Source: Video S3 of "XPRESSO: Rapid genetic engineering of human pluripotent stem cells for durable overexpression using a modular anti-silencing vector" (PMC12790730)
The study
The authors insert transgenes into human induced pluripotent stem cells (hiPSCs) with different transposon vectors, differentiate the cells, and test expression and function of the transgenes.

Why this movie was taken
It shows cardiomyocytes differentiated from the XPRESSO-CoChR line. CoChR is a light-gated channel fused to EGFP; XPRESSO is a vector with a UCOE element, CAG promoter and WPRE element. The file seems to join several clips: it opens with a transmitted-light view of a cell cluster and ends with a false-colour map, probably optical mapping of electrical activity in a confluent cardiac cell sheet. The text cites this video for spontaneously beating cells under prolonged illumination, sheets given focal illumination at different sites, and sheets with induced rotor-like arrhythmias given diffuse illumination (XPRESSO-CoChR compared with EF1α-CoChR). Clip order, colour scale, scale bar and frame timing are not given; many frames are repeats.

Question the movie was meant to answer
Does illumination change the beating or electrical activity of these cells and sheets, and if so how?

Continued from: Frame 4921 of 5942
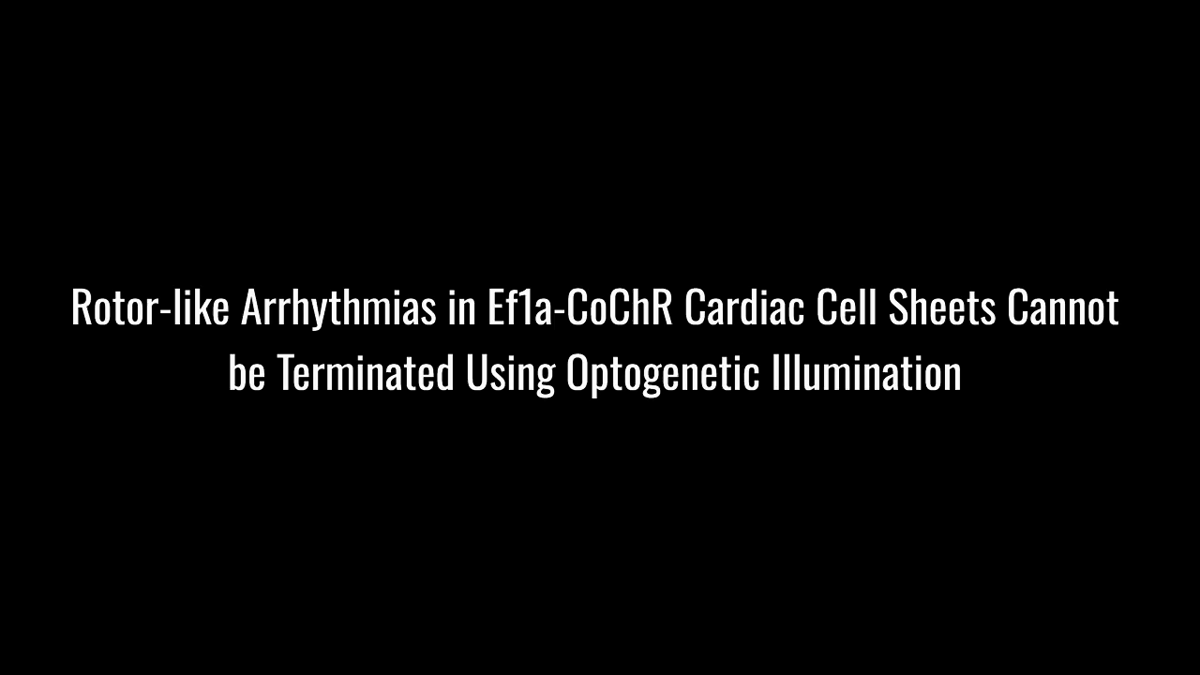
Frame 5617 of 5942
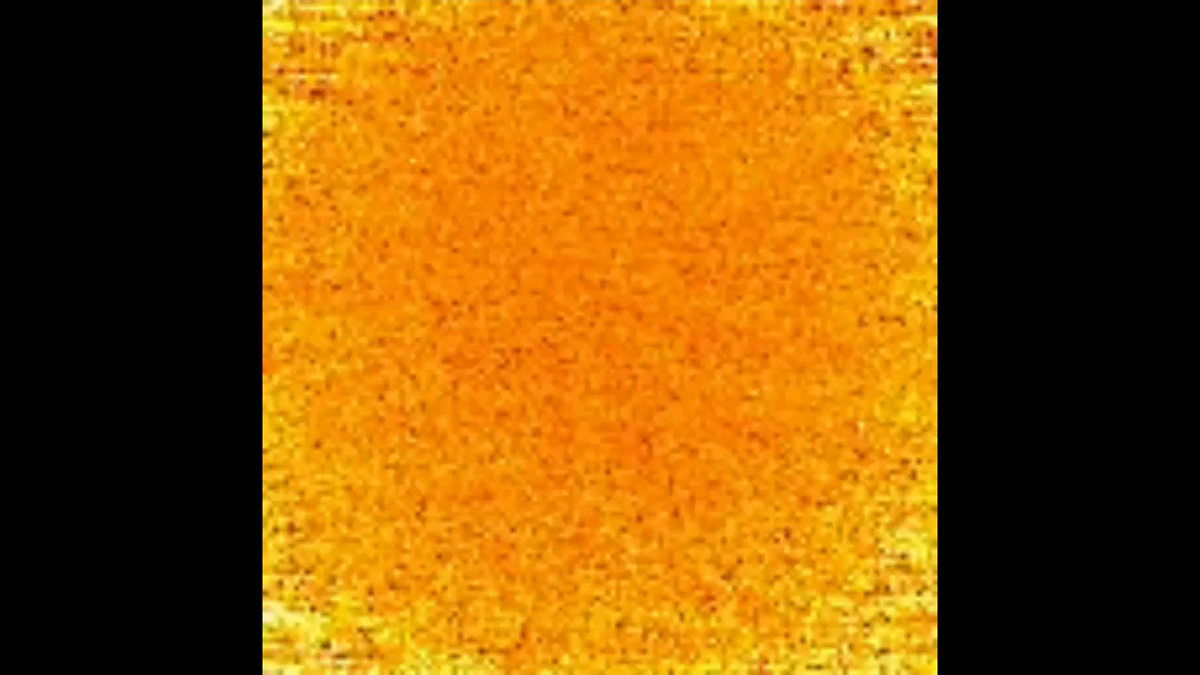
The EF1α-CoChR sheet keeps its rotor through a flash of light, and the XPRESSO-CoChR sheet loses one. In the EF1α sheet a spiral band of excitation, probably followed with a voltage dye, curls around a central tip in every readable view. Once, the whole recording is whited out, probably by the diffuse stimulus flooding the camera; in the next sampled view the spiral is back with the same handedness and nearly the same centre, and it continues to the end. Either CoChR current left an excitable path, or depolarization was too weak or patchy to block the wavefront.

After a title card claiming termination, the XPRESSO sheet also starts with a spiral, turning around a central tip with a second turn of the arm farther out. Between two adjacent samples it disappears from the whole sheet at once: the first wave-free view has only faint patches, and from then on the signal is even. A rotor drifting off an edge would have left its arm crossing the tissue, so simultaneous loss fits stimulation that excited or blocked all the excitable gap together, giving the wave no recovered tissue to enter.

No whited-out view was sampled in this sheet, so the light must fall in the short gap before the rotor vanished, if it follows the same design. Its timing, and so the cause, is inferred from the title card. Light dose and expression may also differ between the sheets.

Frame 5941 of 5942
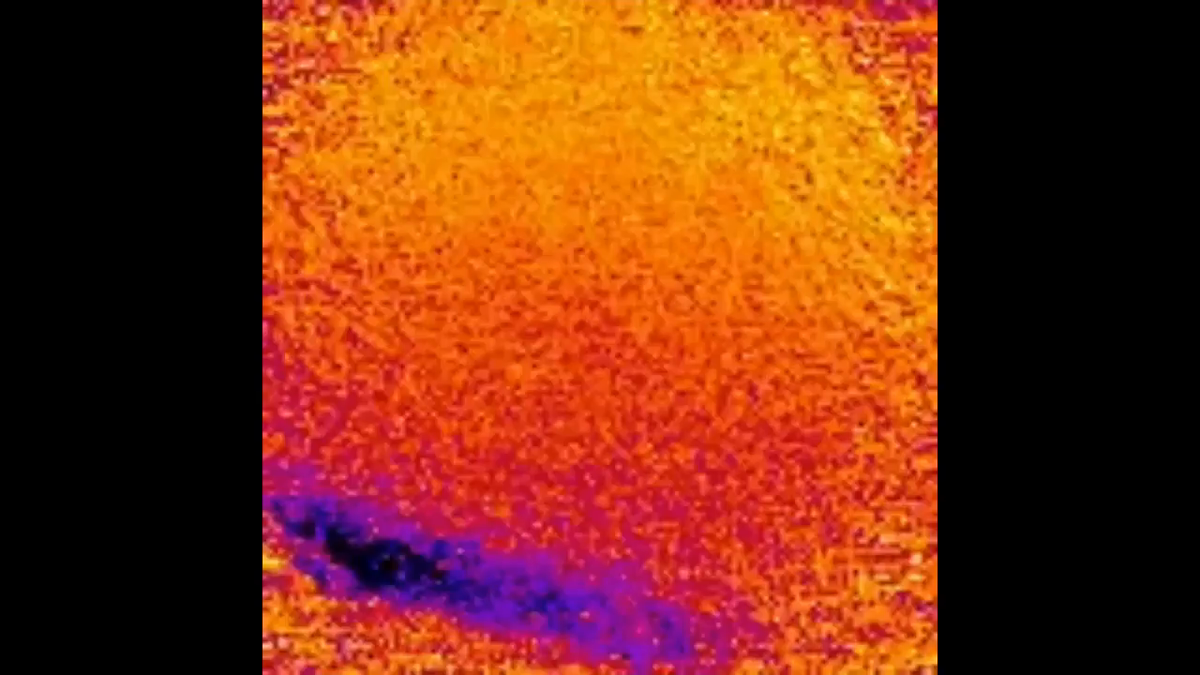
The XPRESSO-CoChR sheet returns to orderly excitation after a long quiet spell. For roughly 170 frames after its rotor vanished no wave crosses the tissue. Then a curved band enters at one margin and travels to the opposite one, with a sharp front and a gradual recovery tail, and the same sequence repeats: six waves, about 30 frames apart, each starting from nearly the same arc. None curls around a tip.

The even signal before them is best read as quiescence. Tissue ahead of each wave sits at a similar level, and the stimulus in the EF1α-CoChR sheet whited out the camera completely, which this signal does not. The pause lasts about five to six of the later wave intervals, so the sheet did not pass straight from light to rhythm; the source had to recover first, or its early impulses failed to spread.

A fixed origin, constant interval and complete crossing are what one pacemaker site at or beyond that margin would give, with gap junctions carrying each beat through fully recovered tissue. That a single source now captures the whole sheet means no rotor survived to compete. External pacing, or re-entry outside the field, could also send in such regular waves. Together with the persisting EF1α-CoChR rotor this supports termination by light followed by normal propagation, in one sheet of each line.

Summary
HiPSC-derived cardiomyocytes beat when pacemaker currents trigger action potentials, gap junctions spread them, and calcium release shortens sarcomeres. CoChR can start this chain with a brief depolarization or, if held open, block it by keeping sodium channels inactivated; a cation channelrhodopsin did both in other engineered human heart tissue (PMC10730631).

The XPRESSO-CoChR cluster beat spontaneously about every 100 frames (441, 541), then followed six flashes one to one at 60 to 80 frames (591 to 1011). In two longer exposures (1831 to 1921, 2341 to 2531) beating stopped with the tissue held contracted. It relaxed promptly when light ended and beat again (from 2041 and 2731). A wider culture beat fast, went still in three exposures (3321 to 3391, 3631, 4021 to 4601), and resumed about 100 to 120 frames after each (3501, 3741, about 4731).

In the electrical maps, the EF1α-CoChR rotor survived a whited-out flash (5171) and lasted to 5321. The XPRESSO-CoChR rotor (5521 to 5581) was gone by 5591; quiet followed, then six regular waves from one margin (5771 to 5941).

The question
Yes: light changes beating, and duration decides how. Brief light paces the cluster; sustained light reversibly silences cluster and culture. No channel-free cells appear in this movie, but in the paper's companion videos cells carrying EGFP without CoChR keep beating while viewed through the EGFP filter, so excitation light alone is an unlikely cause. Motion does not report voltage.

Rotor termination is supported: one sheet per line, EF1α-CoChR persisting and XPRESSO-CoChR stopping everywhere at once. The stimulus itself was not caught in the XPRESSO-CoChR sheet, and light dose and expression were not compared. No focal-illumination clip was found here.

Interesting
First, electrical silence need not be mechanical rest. The cluster stayed contracted throughout both exposures (1851 to 1911, 2351 to 2521), whereas the culture held a posture between its beat extremes (3391, 4351). Persistent calcium entry through L-type channels or CoChR, or slowed export, might hold force. Confidence is high in the cluster's posture, low in its cause. Simultaneous voltage, calcium and force recordings, with L-type block, would test it.

Second, the culture's pause after light was nearly the same after a brief flash (3631), a moderate exposure (3401) and a long one (4611), which argues against sodium loading as its main cause. Resetting or stopping a fast re-entrant rhythm might explain it. The cluster instead waited longer after its longer exposure (about 200 against 120 frames), from two trials only. Graded exposures with voltage mapping would separate these. Confidence is moderate in the delays, low in the cause.

Third, after losing its rotor the XPRESSO-CoChR sheet stayed quiet for five to six wave intervals before one margin drove it regularly (5771 onward). One pacemaker may need to recover before capturing the sheet, though external pacing or activity outside the field is possible. Wider mapping, then local silencing of that site, would distinguish these.

